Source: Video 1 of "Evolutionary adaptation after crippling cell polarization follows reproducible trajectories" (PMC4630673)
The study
The authors delete BEM1 from budding yeast (Saccharomyces cerevisiae, W303 background), let populations evolve in the laboratory, and study growth, cell size, mutations and cell polarization. Bem1 is a regulator of the small GTPase Cdc42; it recruits Cdc42 and its activator Cdc24 to the membrane. Yeast cells choose one site, polarize towards it and bud there.

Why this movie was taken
It is part of the basic description of freshly made bem1∆ cells, before any evolution experiment. Spores came from a diploid with one normal and one deleted copy of BEM1. One field is shown: the spore at bottom left is wild-type and the spore at top right is bem1∆. Imaging is DIC (transmitted light), with no fluorescent marker, in a micro-fabricated channel with constant medium supply. One frame every 3 min; the printed clock (hh:mm) runs from 00:00 to 20:00. No scale bar is visible. The authors use the time of budding as a proxy for polarization.

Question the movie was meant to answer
How do a wild-type and a bem1∆ spore compare in growth, cell size, budding and division after germination, and when do any differences appear?

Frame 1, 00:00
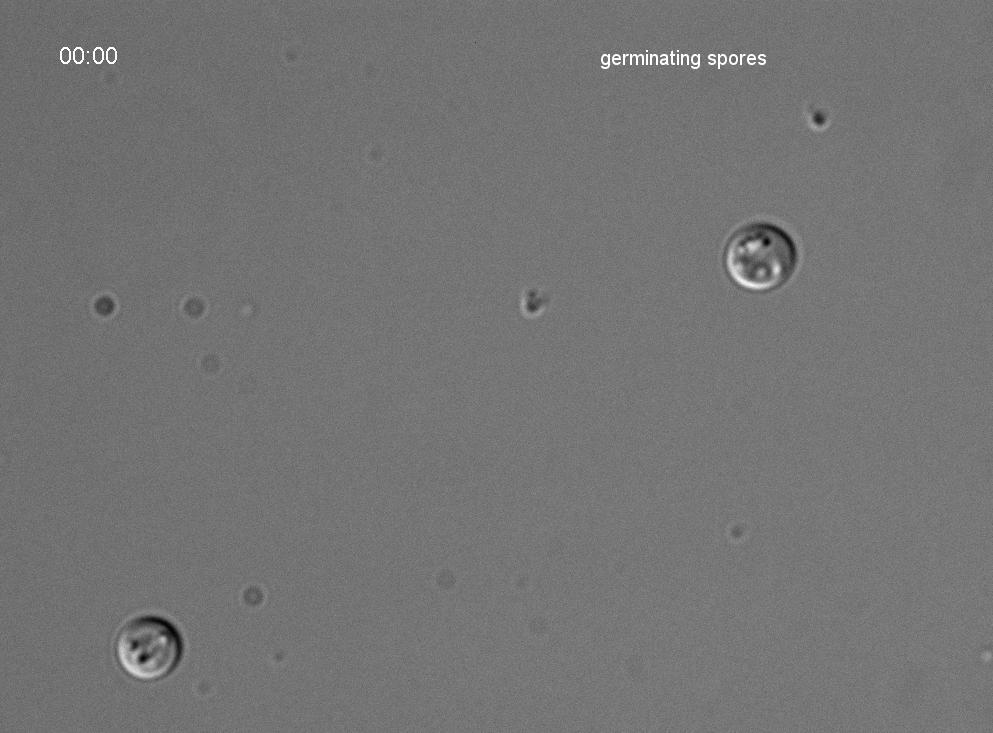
Two haploid spores from the same heterozygous diploid are starting life as single cells, one with BEM1 and one without. A spore is a dormant, thick-walled cell; given nutrients, it rehydrates, softens its wall, resumes metabolism and grows before its first bud. Budding requires one patch of active, GTP-bound Cdc42 on the membrane, which directs actin cables, secretion and septins to that site. Bem1 helps build the patch by holding Cdc42 together with its activator Cdc24, so that active Cdc42 recruits more of its own activation. The deletion tests how well a cell can choose a site without this scaffold, and budding time serves as the readout because no polarity protein is labelled here.

At this moment neither cell shows polarized growth: both are round, with no bud or outgrowth. Their refractile granules and darker inclusions are probably lipid stores and vacuoles, which DIC cannot distinguish. The bem1∆ spore is only slightly wider than the wild-type one, and with one cell of each genotype that could be ordinary variation or a small difference in germination stage. The bem1∆ spore may also carry some Bem1 made by its diploid parent, so a defect could emerge gradually as that protein is diluted by growth.

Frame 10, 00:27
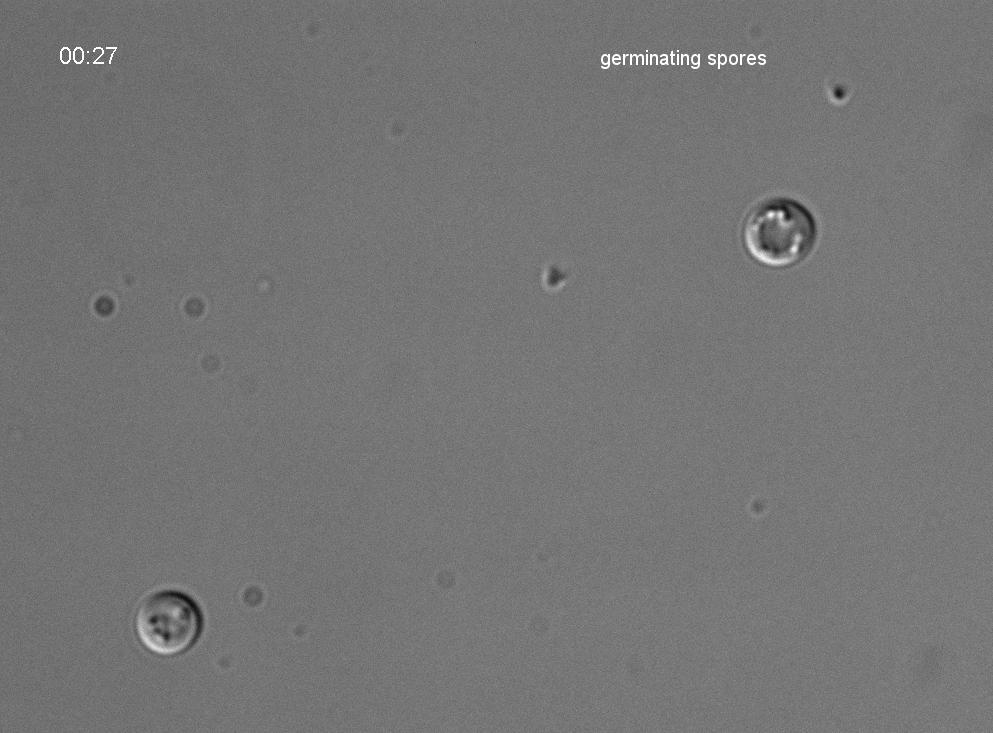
Both spores are still in the germination period before budding, and neither has visibly committed to a polarity site: after 27 min each is round, without a bud, and almost unchanged in diameter. Their interiors, however, are being rearranged. In the wild-type cell, the few prominent dark inclusions shift and give way to several smaller ones. In the bem1∆ cell, the refractile granules, probably lipid droplets, come to lie around a smoother central region that may be a vacuole, although small changes in focus could account for part of this.

Such mobility suggests that the cytoplasm is already fluid and metabolically active in both cells. In other work, dormant yeast spores have a viscous, acidic cytoplasm that loosens as germination proceeds (PMC10118125). Bem1 is not expected to be limiting for this step, since its main known job begins with choosing a bud site, so the similar behaviour so far says nothing yet about polarization.

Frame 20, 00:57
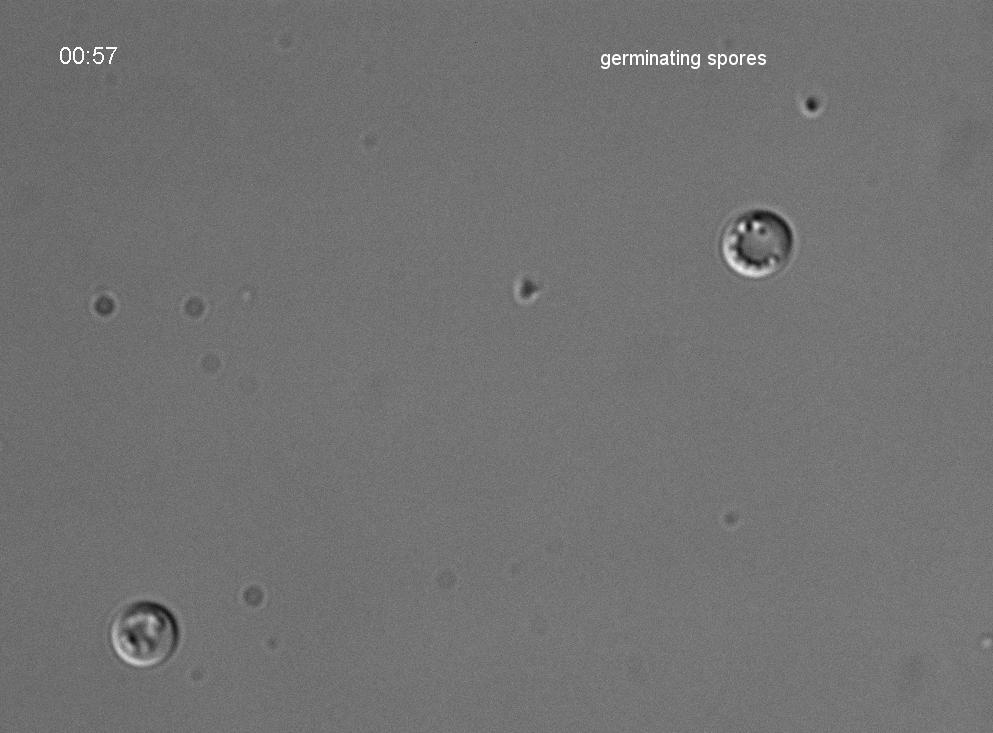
Both spores are still in the lag before budding, but the wild-type one may have begun to swell. Its diameter rises by about 3% during this half hour, whereas the bem1∆ spore, which started about 8% wider, stays the same size; both outlines remain round. A change this small could partly be focus, yet both cells share the same focal plane, so a slightly earlier start in the wild-type spore is the simpler reading. Early germination probably goes mainly into restarting metabolism, mobilizing reserves and remodelling the spore wall.

In the bem1∆ cell, the smooth centre rimmed by granules persists throughout this half hour, which makes a passing focus effect less likely and favours a large vacuole surrounded by lipid droplets, though DIC cannot prove either identity. The wild-type cell's separate dark inclusions keep rearranging and give way to a more irregular, less spotted interior, perhaps through vacuole remodelling or use of stores, with focus possibly contributing. With one cell per genotype, neither difference can be assigned to BEM1. Since neither cell has begun to bud, the movie has not yet tested how well polarity works without Bem1.

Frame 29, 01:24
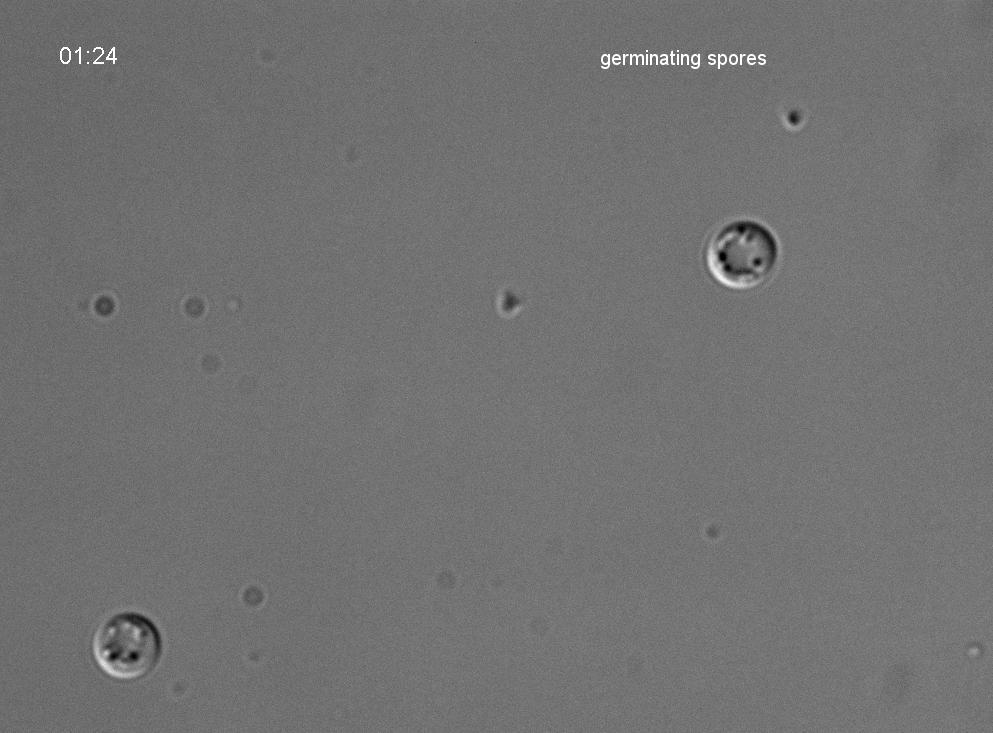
Both spores remain in the pre-budding lag at 01:24, round, unbudded and without measurable enlargement, so neither has yet revealed a polarity site. The absence of a bud in the bem1∆ cell cannot be called a polarity defect while the wild-type cell is equally unbudded. Both are probably still restarting biosynthesis and have yet to reach the size and G1 cyclin activity that trigger Start, the step that normally precedes Cdc42 activation at the bud site.

The wild-type cell's inclusions keep changing position within minutes, and distinct dark spots are present again. This weakens my earlier suggestion that its smoother interior reflected use of stores; movement in and out of focus is simpler. In the bem1∆ cell, the smooth centre persists with granules around its edge, still consistent with a large vacuole bordered by lipid droplets. Granules look darker in both cells, so a focus shift probably explains that better than a change in their contents.

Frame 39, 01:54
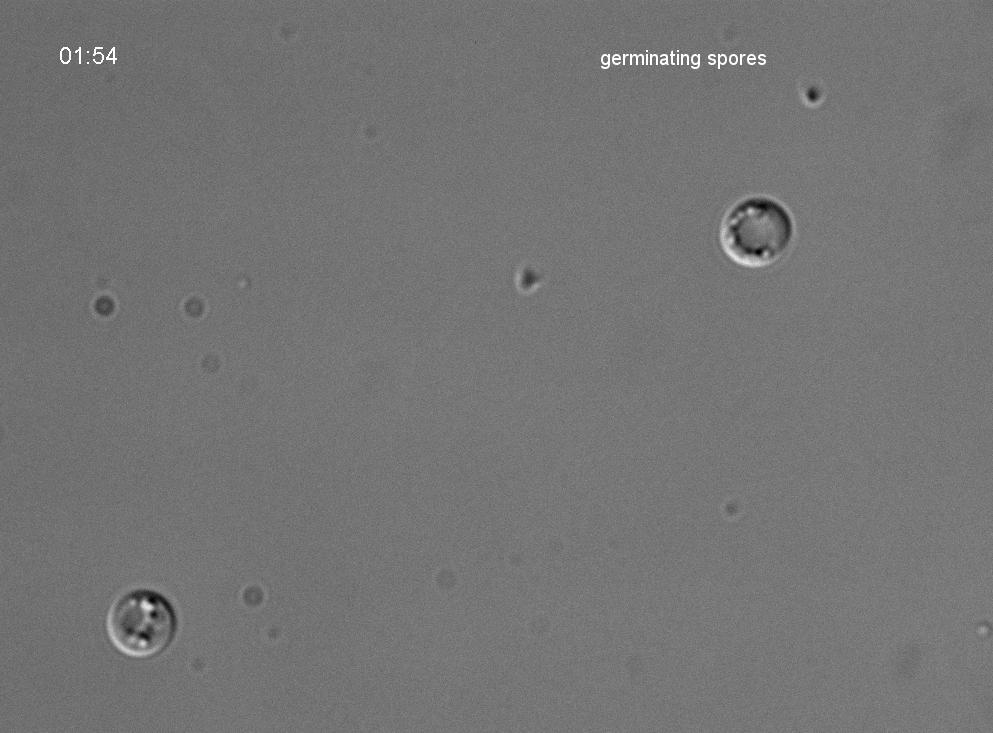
Both cells are still unbudded at 01:54, and swelling is now under way, further advanced in the wild-type spore. Each widens by only about 2-3% in this half hour, but the wild-type cell has gained about 7% in diameter since 00:00 against 2-3% for the bem1∆ cell, and both stay round. Growth is therefore not yet polarized, and Bem1-dependent site selection is still untested. The bem1∆ spore began larger and may simply be at a different stage of germination.

The clearest internal change is in the bem1∆ cell. Its smooth centre becomes broader and more clearly bounded, and the granules that intruded on it now lie in a thin layer near the cell edge. This arrangement lasts through the second half of the interval, which fits a central vacuole that is swelling or fusing with smaller ones and confining the cytoplasm and probable lipid droplets to the periphery. A slow change in focal plane could exaggerate the effect. The wild-type cell shows no equally large smooth region, and its inclusions keep changing position within minutes, so its cytoplasm remains mobile. Vacuole size varies with nutrition and germination stage, so one cell of each genotype cannot link this difference to BEM1.

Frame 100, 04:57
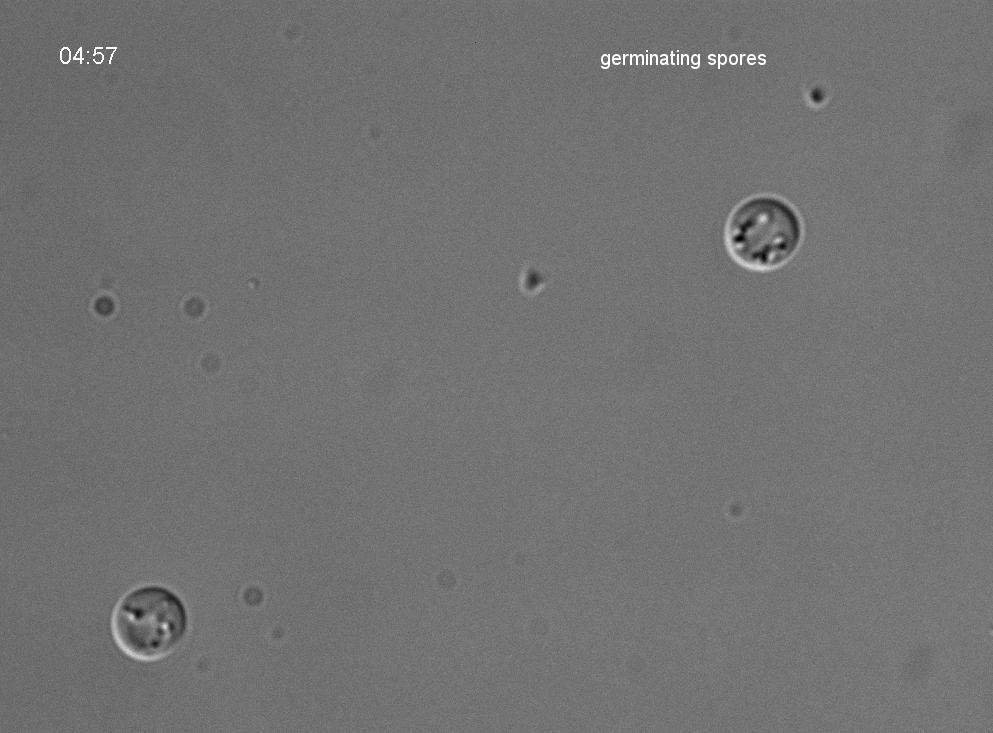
Both spores have moved from reorganizing their contents to slow growth in all directions, and the wild-type spore is catching up in size. Since 01:54 the wild-type diameter has risen by about 9-11% and the bem1∆ diameter by about 5-8%, and both outlines remain round without a bud. New membrane and wall are therefore probably being added all around the surface, with no stable Cdc42 patch focusing secretion. The bem1∆ spore began about 8% wider, and the two are now nearly equal. Enlargement before budding clearly proceeds without BEM1, although inherited protein could still contribute; its slower pace here may reflect the larger starting size, germination stage or the deletion, and one pair cannot tell these apart. Both are probably in G1, building the biosynthetic capacity and cyclin activity needed for Start.

The bem1∆ cell's broad, clear centre does not persist: coarse granules repeatedly intrude on it and shift around its edge. This weakens my suggestion of steady vacuole swelling and favours a vacuole that changes shape, or granules moving through the focal plane. The wild-type cell's inclusions also remain mobile.

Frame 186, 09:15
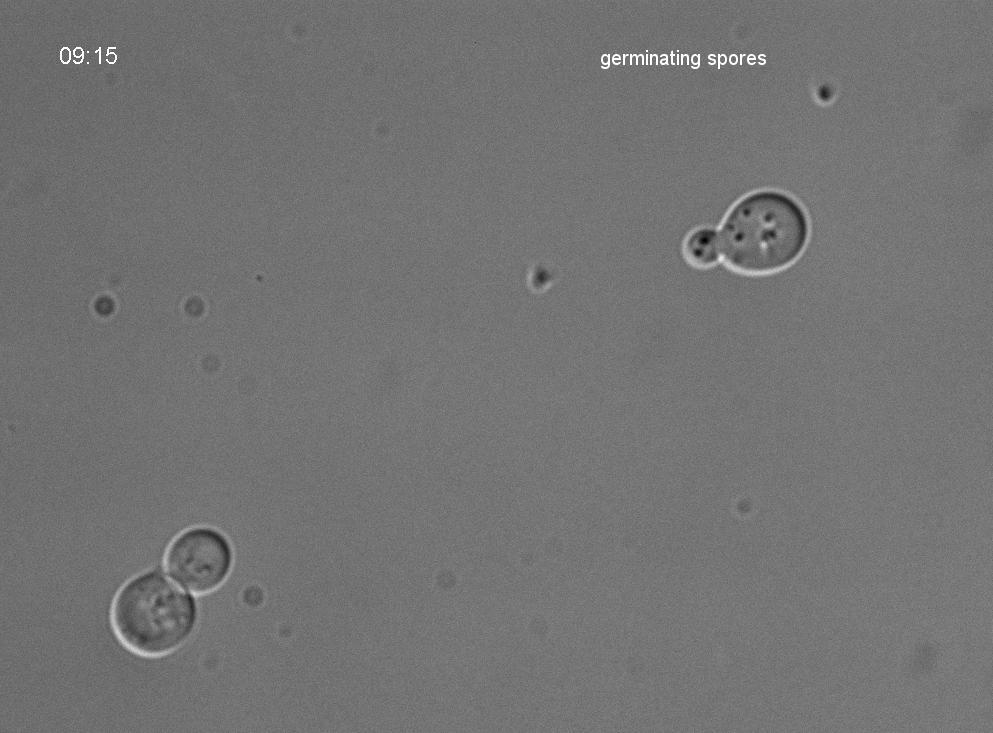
Both cells have now polarized and budded, the bem1∆ cell about one and three quarter hours later. The wild-type cell forms a point at 06:48-06:51 and carries a small bud by 06:54-06:57; the bem1∆ cell shows its first small bud at about 08:42-08:48. The two were nearly the same size when the wild-type cell budded, and the bem1∆ cell has since become slightly larger than the wild-type mother, as expected if growth continues while a site is being established. One pair cannot separate this from variation in germination.

The approach to budding also differs. The wild-type cell is round until minutes before its bud appears, whereas the bem1∆ cell becomes oval after about 07:20 and tapers toward the future bud site from about 08:03, some 40 min before budding. Its active Cdc42 was perhaps spread over a broad cap before focusing, although germinating spores in other work also pass through a phase of polarized growth before budding (PMC2258198). Bud emergence shows that a workable site can form without BEM1, perhaps through Rsr1-directed recruitment of Cdc24, a Bem1-independent Cdc42 mechanism such as the one modelled in PMC10579396, or inherited Bem1.

The wild-type bud expands fast until about 08:03, then slows, while its mother barely changes size, so secretion is mostly directed into the bud. The two remain attached; DIC cannot show whether cytokinesis is complete.

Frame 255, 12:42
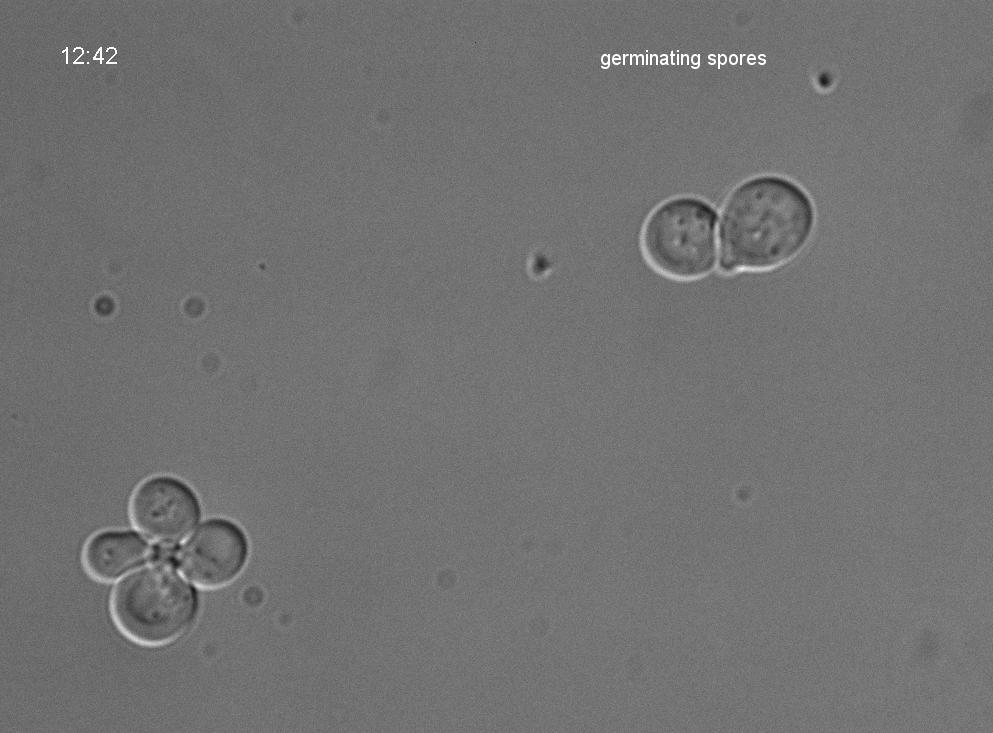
The wild-type lineage has moved on to further rounds of budding, while the bem1∆ lineage has put most of its growth into enlarging the two bodies it already had. A new wild-type bud emerges at about 09:24-09:27, some two and a half hours after the first, and a second at about 10:20-10:30. The earlier one is rounded and nearly as large as the first daughter by 10:48; the later one elongates through 12:42. Parentage is hard to assign, but both arise at the old mother-daughter junction, the axial position expected of haploid yeast, in which landmarks left at the division site steer Cdc42 (PMC7328677).

The bem1∆ bud roughly doubles in diameter and ends larger than the wild-type daughters. Its mother widens by about 10%, whereas the wild-type mother hardly changes, so growth without Bem1 probably continues while the next site is slow to form. A small projection appears on the bem1∆ mother beside the old neck at about 11:30-12:00 but barely expands by 12:42. It may be a landmark-guided second bud growing weakly, or only a local wall deformation.

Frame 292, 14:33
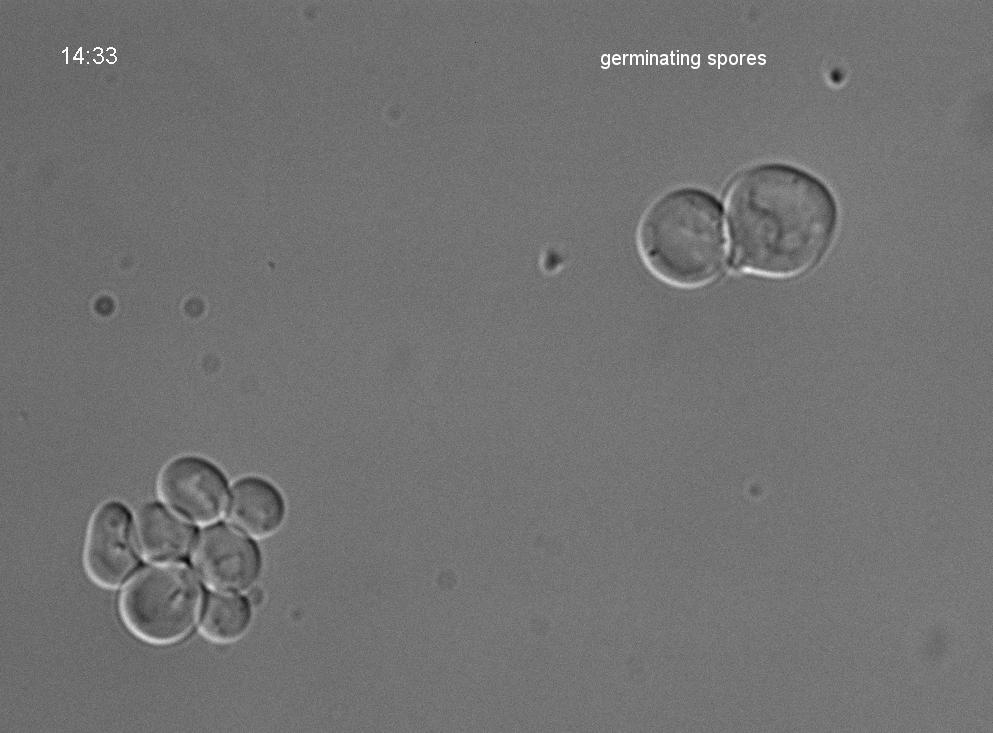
The wild-type lineage keeps turning growth into new cells, whereas the bem1∆ pair grows without adding a clear bud. From 12:42 to 14:33 the wild-type cluster goes from four distinct bodies to seven. One body comes into view in the central junction at 12:45-13:00 as the elongated cell swings aside, so its bud was probably already growing there. The round body formed at about 09:25 puts out a bud at about 13:00. The third appears beside the original mother at 13:39, already well grown, in a single step in which the crowded cells shift; it must have grown out of view, and its parent is uncertain. The visible buds enlarge while the original mother hardly changes size, consistent with Cdc42-directed secretion repeatedly focusing growth into buds.

Both bem1∆ bodies instead widen by nearly 20%, roughly 60-70% in volume if they are near-spherical, so biosynthesis is not what holds them back. They probably remain in a prolonged unpolarized state, adding wall over much of their surface. The projection beside the neck has not expanded, which weakens the second-bud interpretation and favours a wall deformation or stalled polarization. Dilution of inherited Bem1 could contribute, but one lineage cannot show this.

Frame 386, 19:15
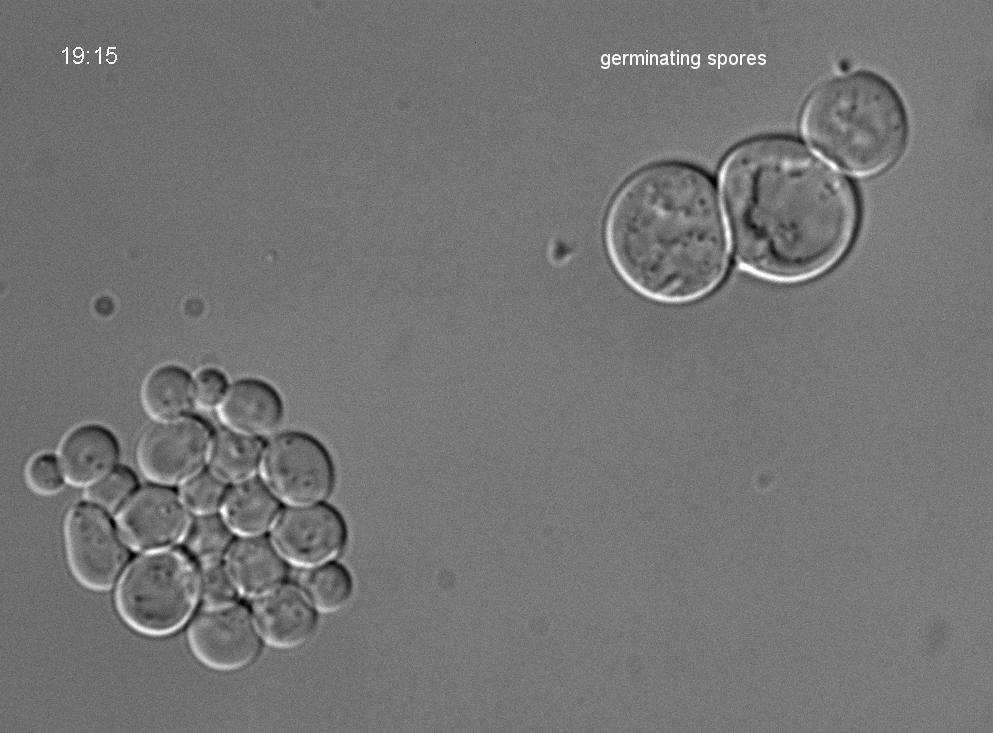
The bem1∆ lineage finally completes a second polarization, about nine hours after its first, while the wild-type lineage grows from seven bodies to roughly twenty. Before budding, both bem1∆ bodies keep expanding, and large, smooth, rounded compartments, almost certainly vacuoles, become prominent inside them from about 15:00, so part of their bulk is not cytoplasm. The larger one, the original mother, shows a slight point at 17:48 and an unmistakable small bud by 17:51-17:54. That bud enlarges quickly until about 18:33, then slows, and by 19:15 it is wider than the original wild-type mother. Its parent barely grows meanwhile, so secretion has been redirected into the bud. The smaller bem1∆ body continues to enlarge without budding.

Once a site exists, delivery of membrane and wall evidently works; forming an active Cdc42 patch is probably the slow step, although delayed cell-cycle entry could contribute. The bud arises far from the old neck, so the earlier projection was an abandoned site or wall deformation. Haploids normally bud beside the last division site, and strains from this study described elsewhere carry a functional BUD4 in place of W303's defective copy (PMC10579396). The distant site therefore suggests that the axial cue had faded after nine hours or was poorly read without Bem1, though one bud cannot establish either.

